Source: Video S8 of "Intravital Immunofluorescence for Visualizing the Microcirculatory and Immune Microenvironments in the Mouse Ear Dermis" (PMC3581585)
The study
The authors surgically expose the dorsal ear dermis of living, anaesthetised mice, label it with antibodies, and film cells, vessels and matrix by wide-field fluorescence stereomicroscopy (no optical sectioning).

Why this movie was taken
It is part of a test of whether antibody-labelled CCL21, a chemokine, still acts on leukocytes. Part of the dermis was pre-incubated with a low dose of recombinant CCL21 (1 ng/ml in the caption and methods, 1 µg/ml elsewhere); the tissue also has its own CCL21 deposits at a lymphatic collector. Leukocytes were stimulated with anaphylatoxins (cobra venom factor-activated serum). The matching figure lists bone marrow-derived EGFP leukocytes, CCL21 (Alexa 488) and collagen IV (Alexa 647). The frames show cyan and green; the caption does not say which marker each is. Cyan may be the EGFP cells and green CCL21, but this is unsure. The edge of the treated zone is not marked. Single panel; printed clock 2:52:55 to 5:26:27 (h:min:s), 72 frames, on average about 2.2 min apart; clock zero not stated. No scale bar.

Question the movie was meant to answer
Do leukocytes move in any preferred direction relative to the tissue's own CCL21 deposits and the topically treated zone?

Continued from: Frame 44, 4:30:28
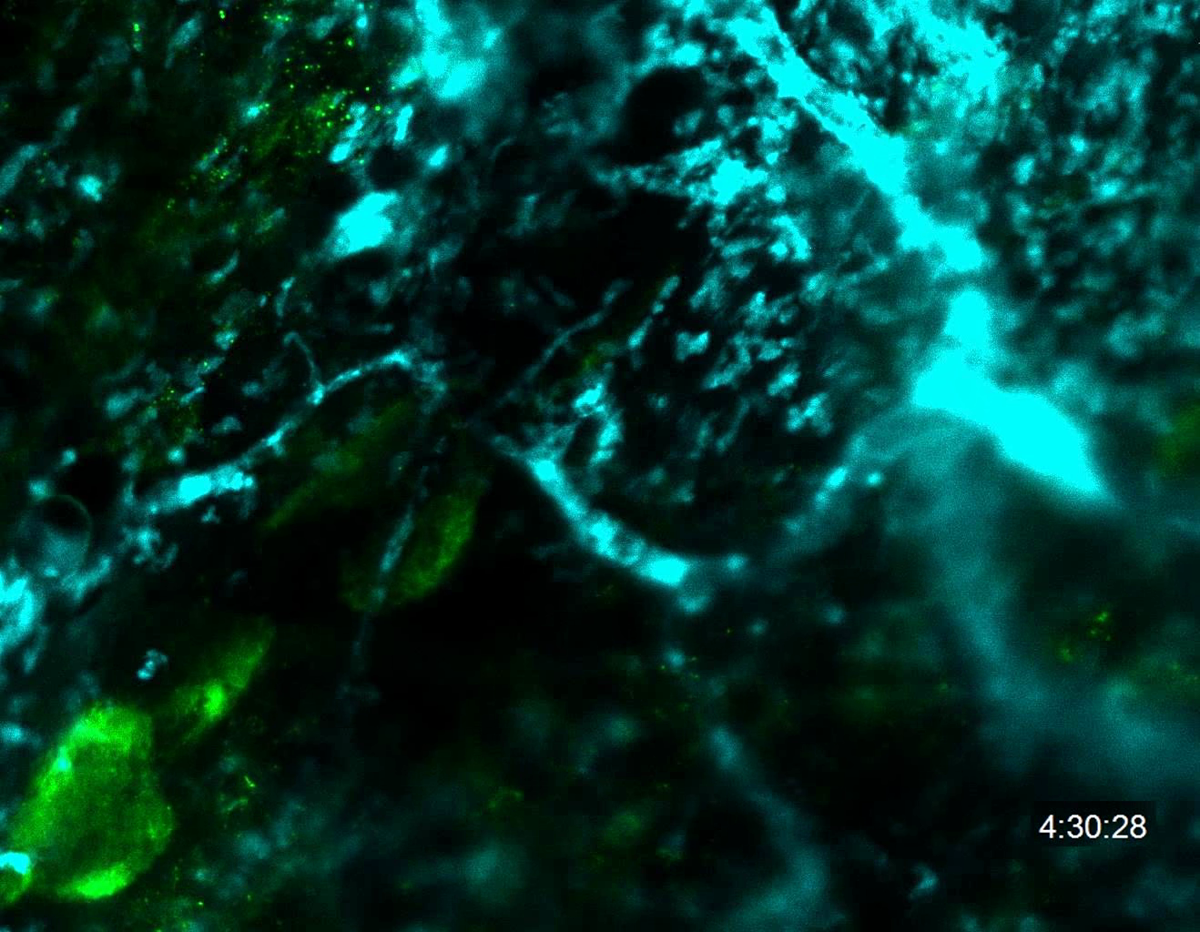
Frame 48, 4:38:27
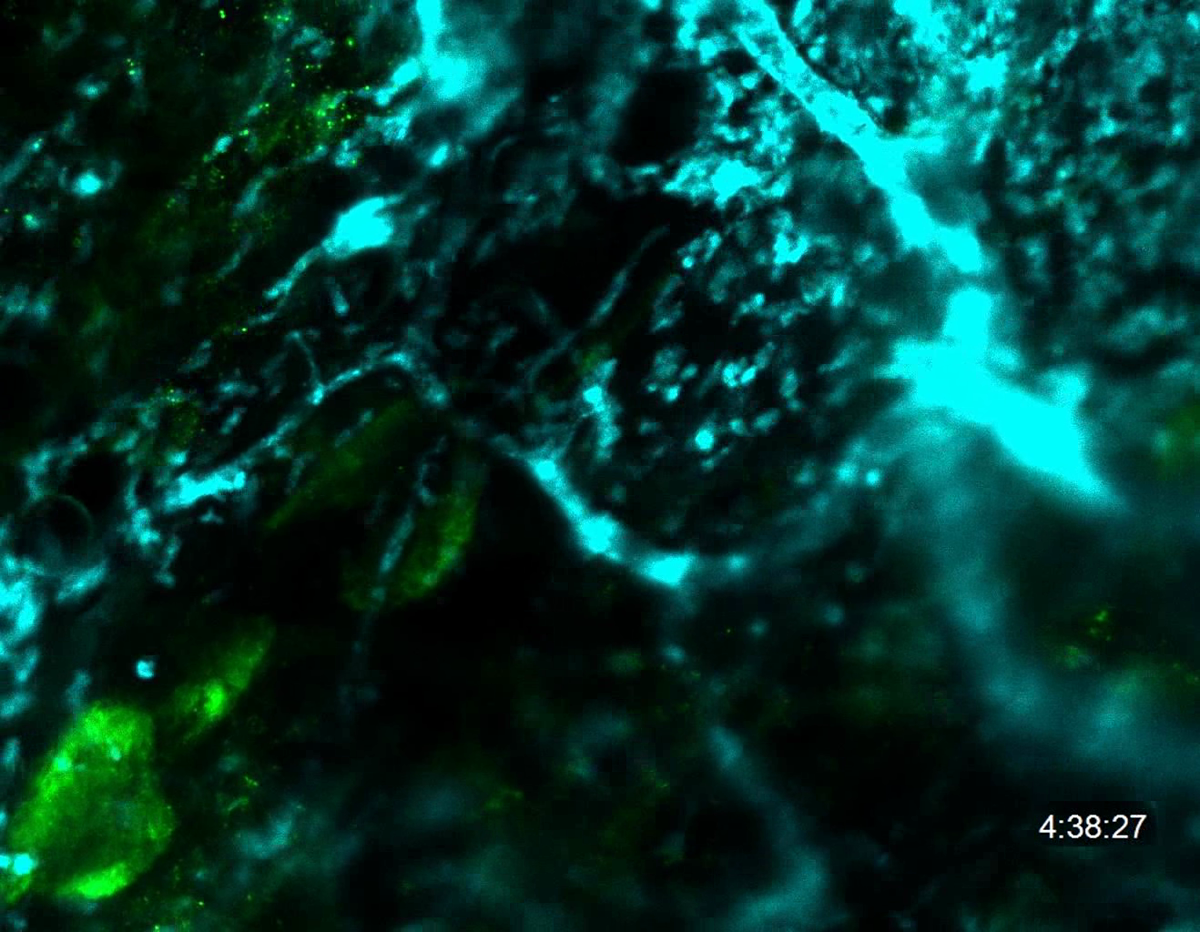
Leukocytes keep switching between stretched and compact shapes in the matrix, while those around the branch point probably gather and disperse in bouts. In the gap, cells lie elongated along the slanting axis up to about 4:34, then by 4:38:27 many are small and rounded, scattered without a shared heading. This fits activated cells retracting their protrusions and pausing, though some may have been replaced by others.

On the outer side of the branch point, a bulge like the one that faded by 4:30:28 returns around 4:34 and lasts through 4:38:27. A spur also projects from the trunk above it from 4:36. Repeated clustering or emigration at a favoured site could explain this, but saturation hides any crossing. In the link to the finer branch, the same spot still holds its place as neighbours thin out, supporting firm adhesion.

The solitary cell near the presumed CCL21 sac elongates, then compacts almost in place; the sac still has no cuff.

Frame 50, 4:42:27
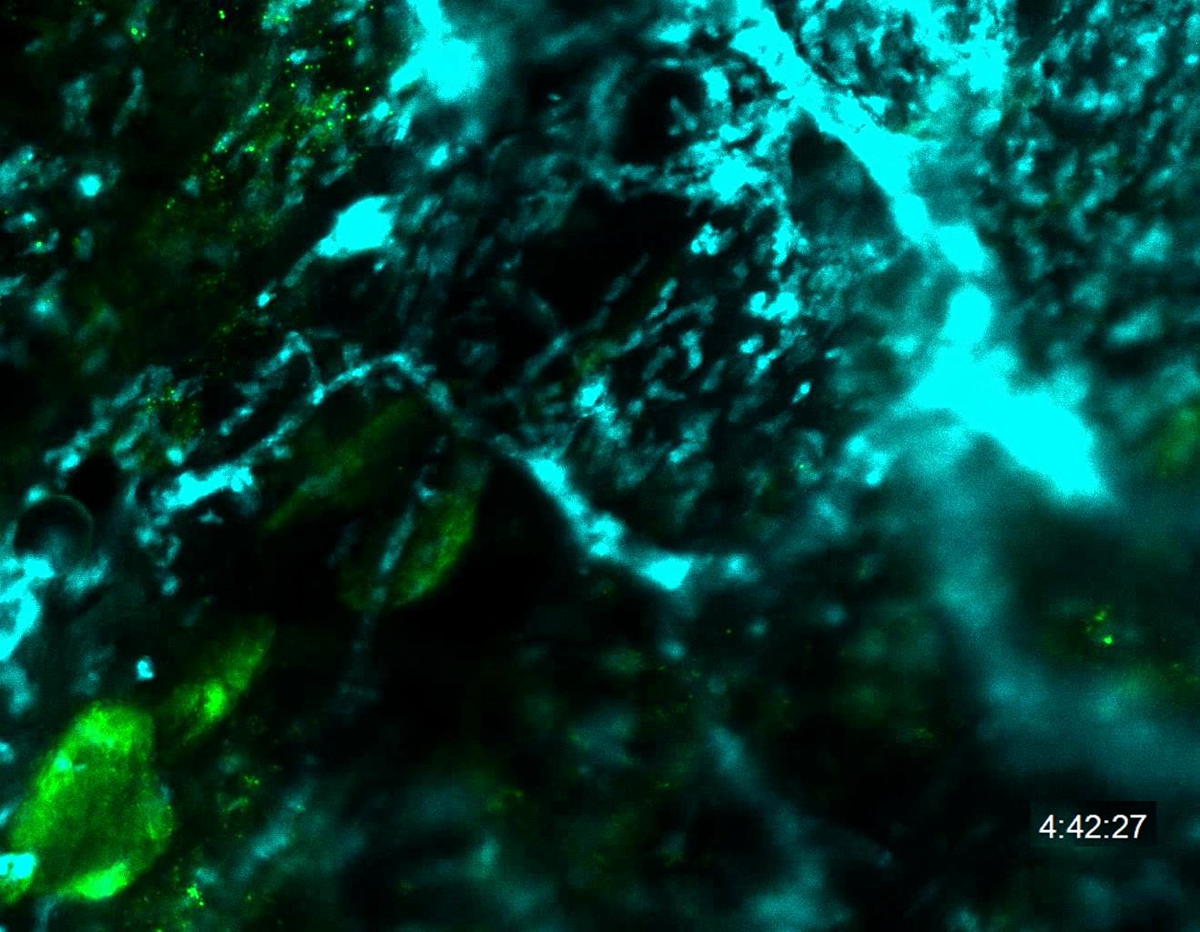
More leukocytes in the gap are stretched again after the rounder shapes of 4:38:27. Slim cells sharing the slanting axis are commoner by 4:40:28, and about half the resolved cells remain elongated at 4:42:27. One bright, rounded cell is replaced by a dimmer, elongated body at almost the same place, probably the same cell spreading. Return to this axis supports guidance by matrix fibres, which sets alignment without choosing a direction.

At the branch point, the outer bulge shrinks by 4:40:28 and is broad and hazy at 4:42:27, so this bout does not end cleanly. In the link to the finer branch, the stationary spot stays where it has been since 4:18:27, about 24 minutes, and other cells now crowd against it. This supports adhesion, although an inert or dying cell would also stay put.

Below the presumed CCL21 sac, a granular cluster of that label appears at 4:40:28 and shifts along the sac's lower side by 4:42:27, with a faint leukocyte-channel body beside it. A mobile phagocyte carrying ingested label would explain this. The solitary cell barely moves, and no cuff forms.

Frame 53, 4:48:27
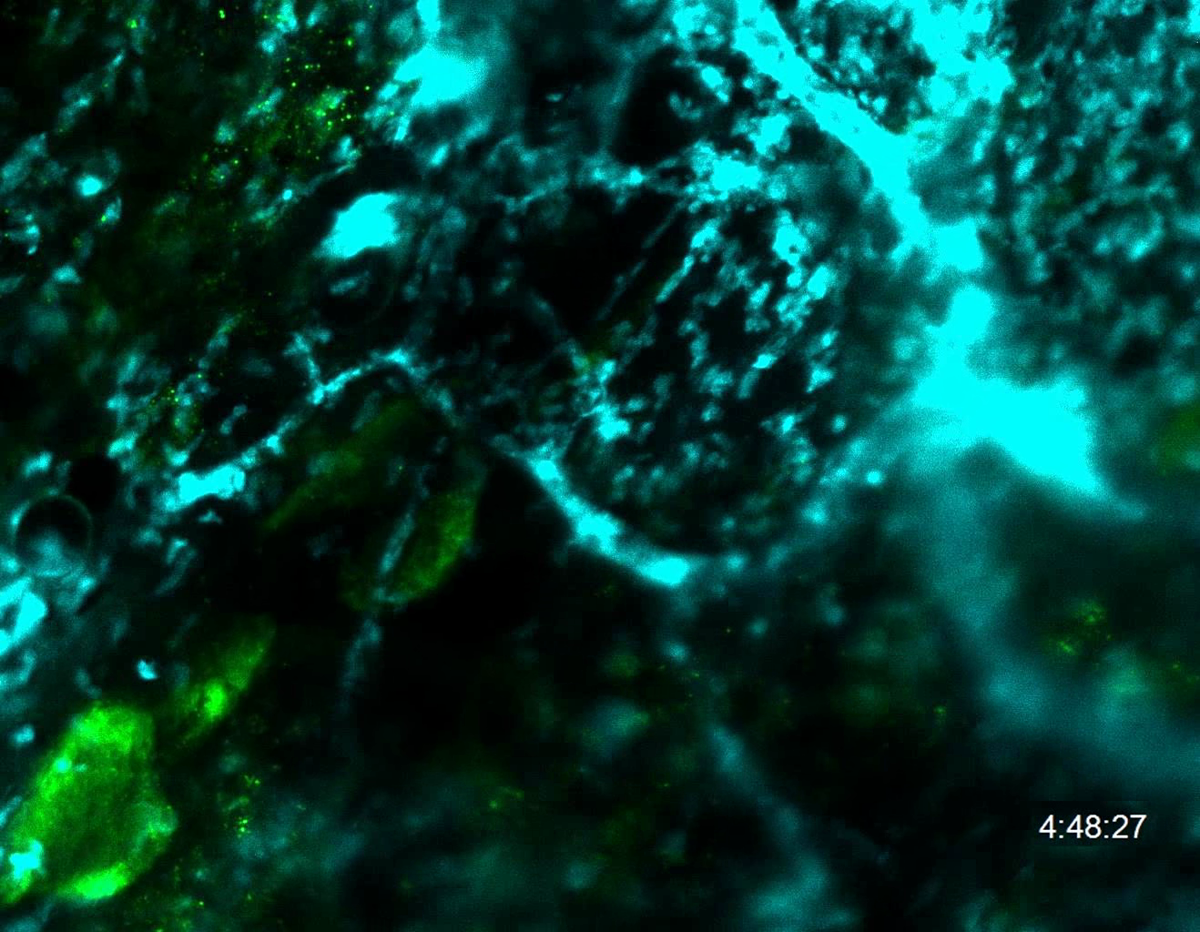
Leukocytes are probably gathering again on the outer side of the branch point, a third bout only partly separated from the second. A small projection at 4:46:27 broadens by 4:48:27, while signal fills the narrow neck between the trunk and this mass. A locally activated, adhesive wall could retain cells there repeatedly, or crowded flow could pack and release them, but saturation and depth still hide any crossing.

In the link to the finer branch, the cluster of neighbours breaks up into a looser string, so it was transient; the compact spot they had crowded against has held its place for about 30 minutes, consistent with firm adhesion. Cells in the gap keep reshaping, many still on the slanting axis, without a shared heading.

The granular presumed CCL21 label travels along the sac's outer flank, reaching a group of fixed puncta beside the sac by 4:48:27. The large deposits do not shift, so this is a carried fraction, probably inside a phagocyte. The solitary cell near the sac stays put, and no cuff forms.

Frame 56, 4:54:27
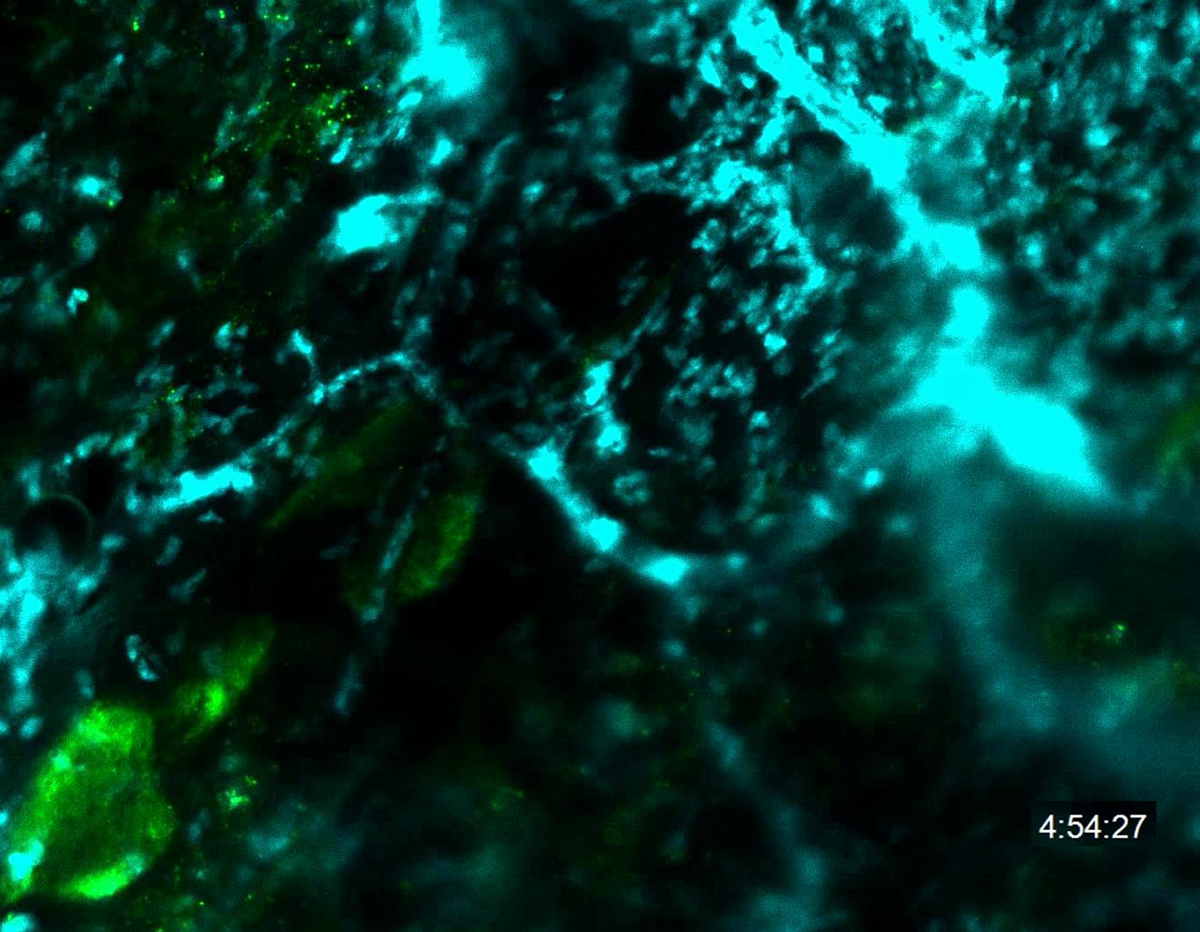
Leukocytes in the gap keep exchanging contacts while their overall mix of slim and compact shapes changes little. At 4:52:27 slim streaks on the slanting axis stand out toward the branch point, and a short chain links some cells near the inner side of the finer branch. At 4:54:27 the chain has broken up and smaller, irregular cells crowd the side nearer the trunk. Brief contacts on shared matrix tracks fit this better than a stable common polarity, though individual headings cannot be followed.

The third bout at the branch point is waning: its outer bulge narrows over these six minutes. In the link, the compact spot has barely moved for about 36 minutes, strengthening the case for firm adhesion. The finer branch's signal separates into distinct clumps, probably packed cells with emptier stretches between them.

The granular label that came up the sac's flank lingers among the fixed puncta there, where its carrier cannot be separated from them. The solitary cell near the sac appears as two adjoining bodies at 4:52:27, perhaps with a neighbour, then as one irregular outline. A few dim, slim bodies appear between the finer vessel's far end and the sac, too few and too briefly to indicate recruitment.

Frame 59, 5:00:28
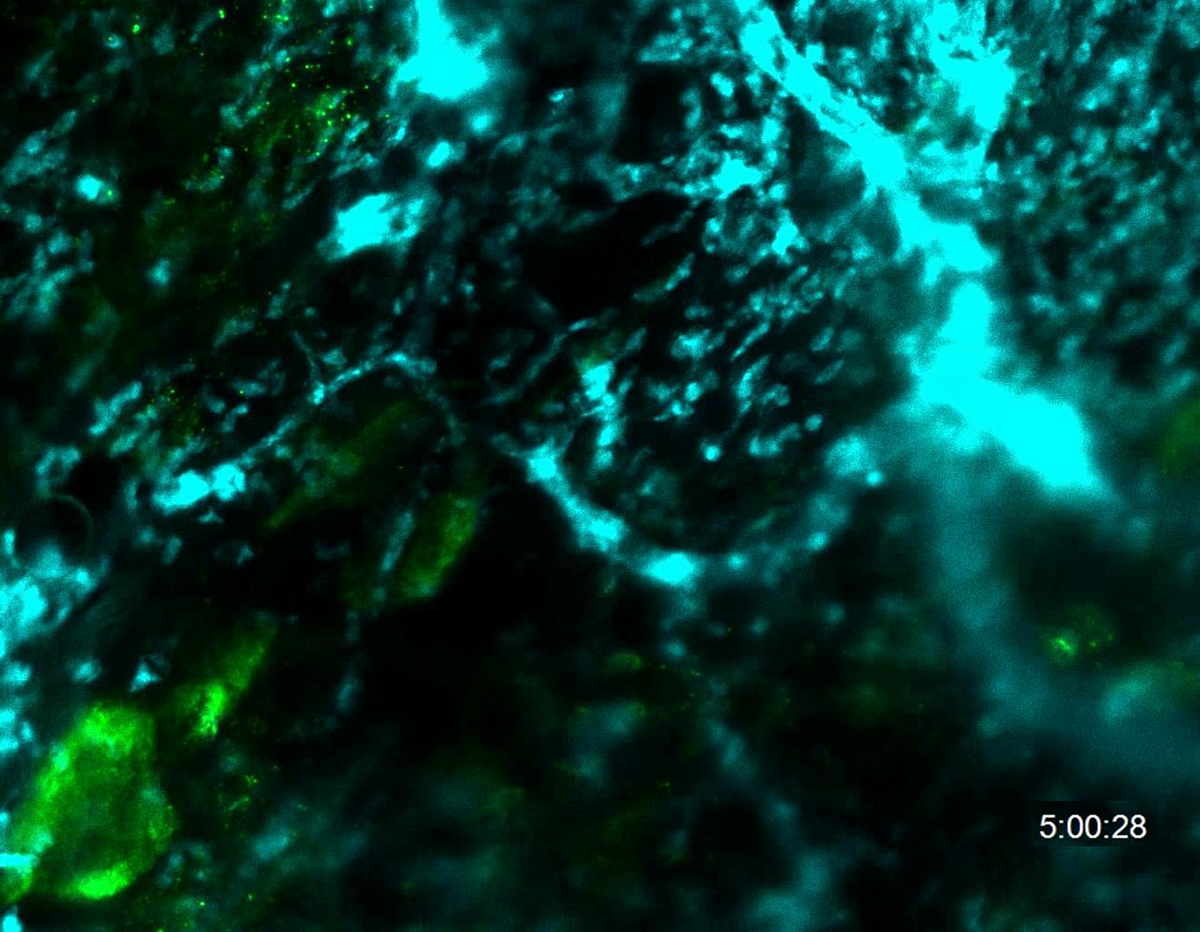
Leukocytes near the trunk are spreading into the gap again, and more of them are elongated along the familiar slanting axis. At 4:54:27 many sit in a nearly continuous band close to the trunk. This loosens over the next four minutes, and by 5:00:28 it has broken into separate clumps, with many slim cells across the middle of the gap. Activated cells extending actin-rich protrusions along shared matrix tracks would explain this, but the axis still gives no net heading.

In the link, the compact spot has held its place for about 42 minutes while neighbours gather beside it, further supporting firm adhesion. The finer branch's clumps partly merge, so packed cells have probably shifted inside, and signal builds up in the side branch joining the upper trunk. The branch-point mass shows no clear new bout.

Between 4:56 and 5:00:28 granular label leaves the puncta beside the sac and appears over the near part of the tapered presumed CCL21 segment, probably the same carrier. It therefore brings label onto this deposit rather than taking it off. The solitary cell compacts and spreads in place, and the dim bodies above it have faded.

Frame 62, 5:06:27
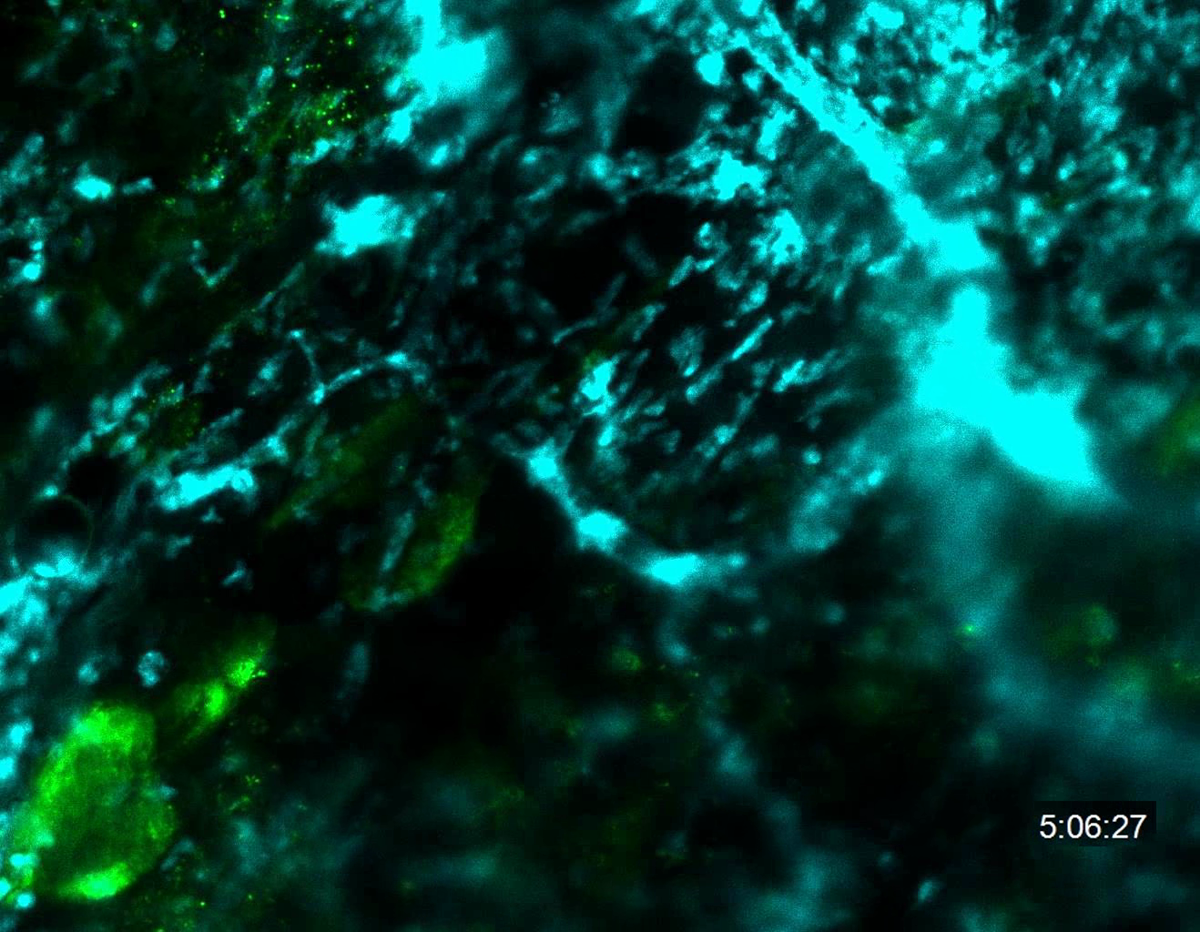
Leukocytes in the side branch beside the upper trunk appear to clear its junction within minutes. Signal built up there by 5:00:28 joins the trunk as a bridge at 5:02:27, shrinks to a stub by 5:04:27 and is gone at 5:06:27. Packed cells may have entered the trunk or dispersed into the matrix; single-cell direction is unresolved, and a focus shift may contribute.

On the branch point's outer side, a bulge reappears at 5:04:27 and flattens into a broader shoulder by 5:06:27, a fourth bout that supports a repeatedly adhesive site. In the link, neighbours of the compact spot break up and regroup while it holds its place, now for about 48 minutes. Cells in the gap show their strongest shared alignment so far from 5:02:27, again on the slanting axis, consistent with elongation along matrix tracks but not with any net heading.

The granular label creeps along the tapered presumed CCL21 segment toward its far end, while the segment stays fixed; its carrier is crawling over or along the deposit. A second mobile granule appears over the deeper branch at 5:06:27. The solitary cell near the sac rounds up almost in place, and no cuff forms.

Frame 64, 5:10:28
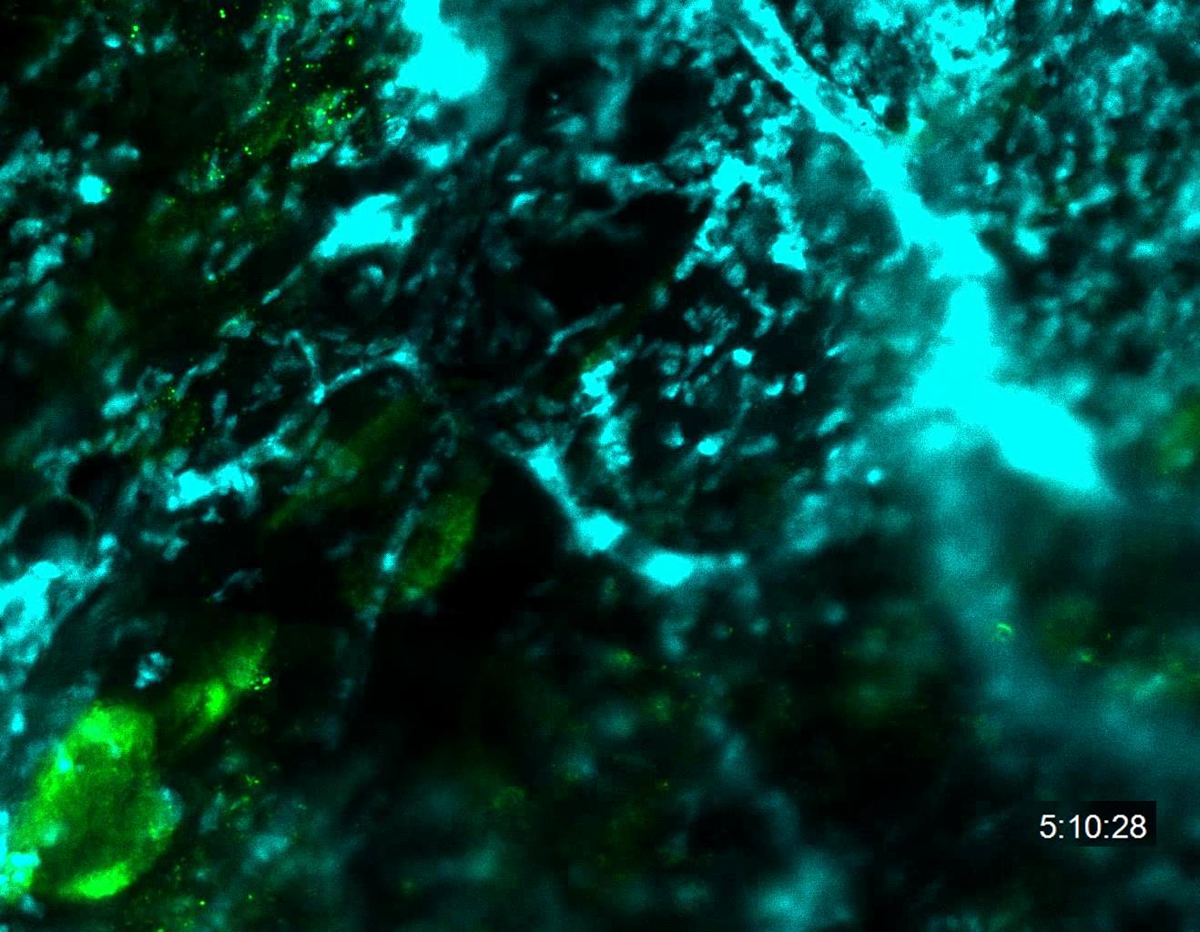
Leukocytes in the gap lose much of their shared alignment. At 5:08:27 many are still slim on the slanting axis, some with a bright, thicker end, where cell bodies may be gathering as thinner extensions withdraw. By 5:10:28 more separate, compact cells lie among elongated ones pointing in mixed directions. Retracting actin-driven protrusions would explain this, though some cells may have been exchanged; the presumed CCL21 puncta look round throughout, so smearing of the image is unlikely to have created the streaks.

The fourth bout at the branch point ends: its outer shoulder is a small projection at 5:08:27 and mostly smooth by 5:10:28. In the link, the compact spot has held its place for about 52 minutes, further supporting firm adhesion.

The granular label steps just off the tapered presumed CCL21 segment at 5:08:27 and overlaps its edge again at 5:10:28. Such back-and-forth movement is what a crawling cell would do, not label diffusing from the deposit. The second granule moves along the deeper branch. The solitary cell near the sac spreads irregularly in place, still without a cuff forming.

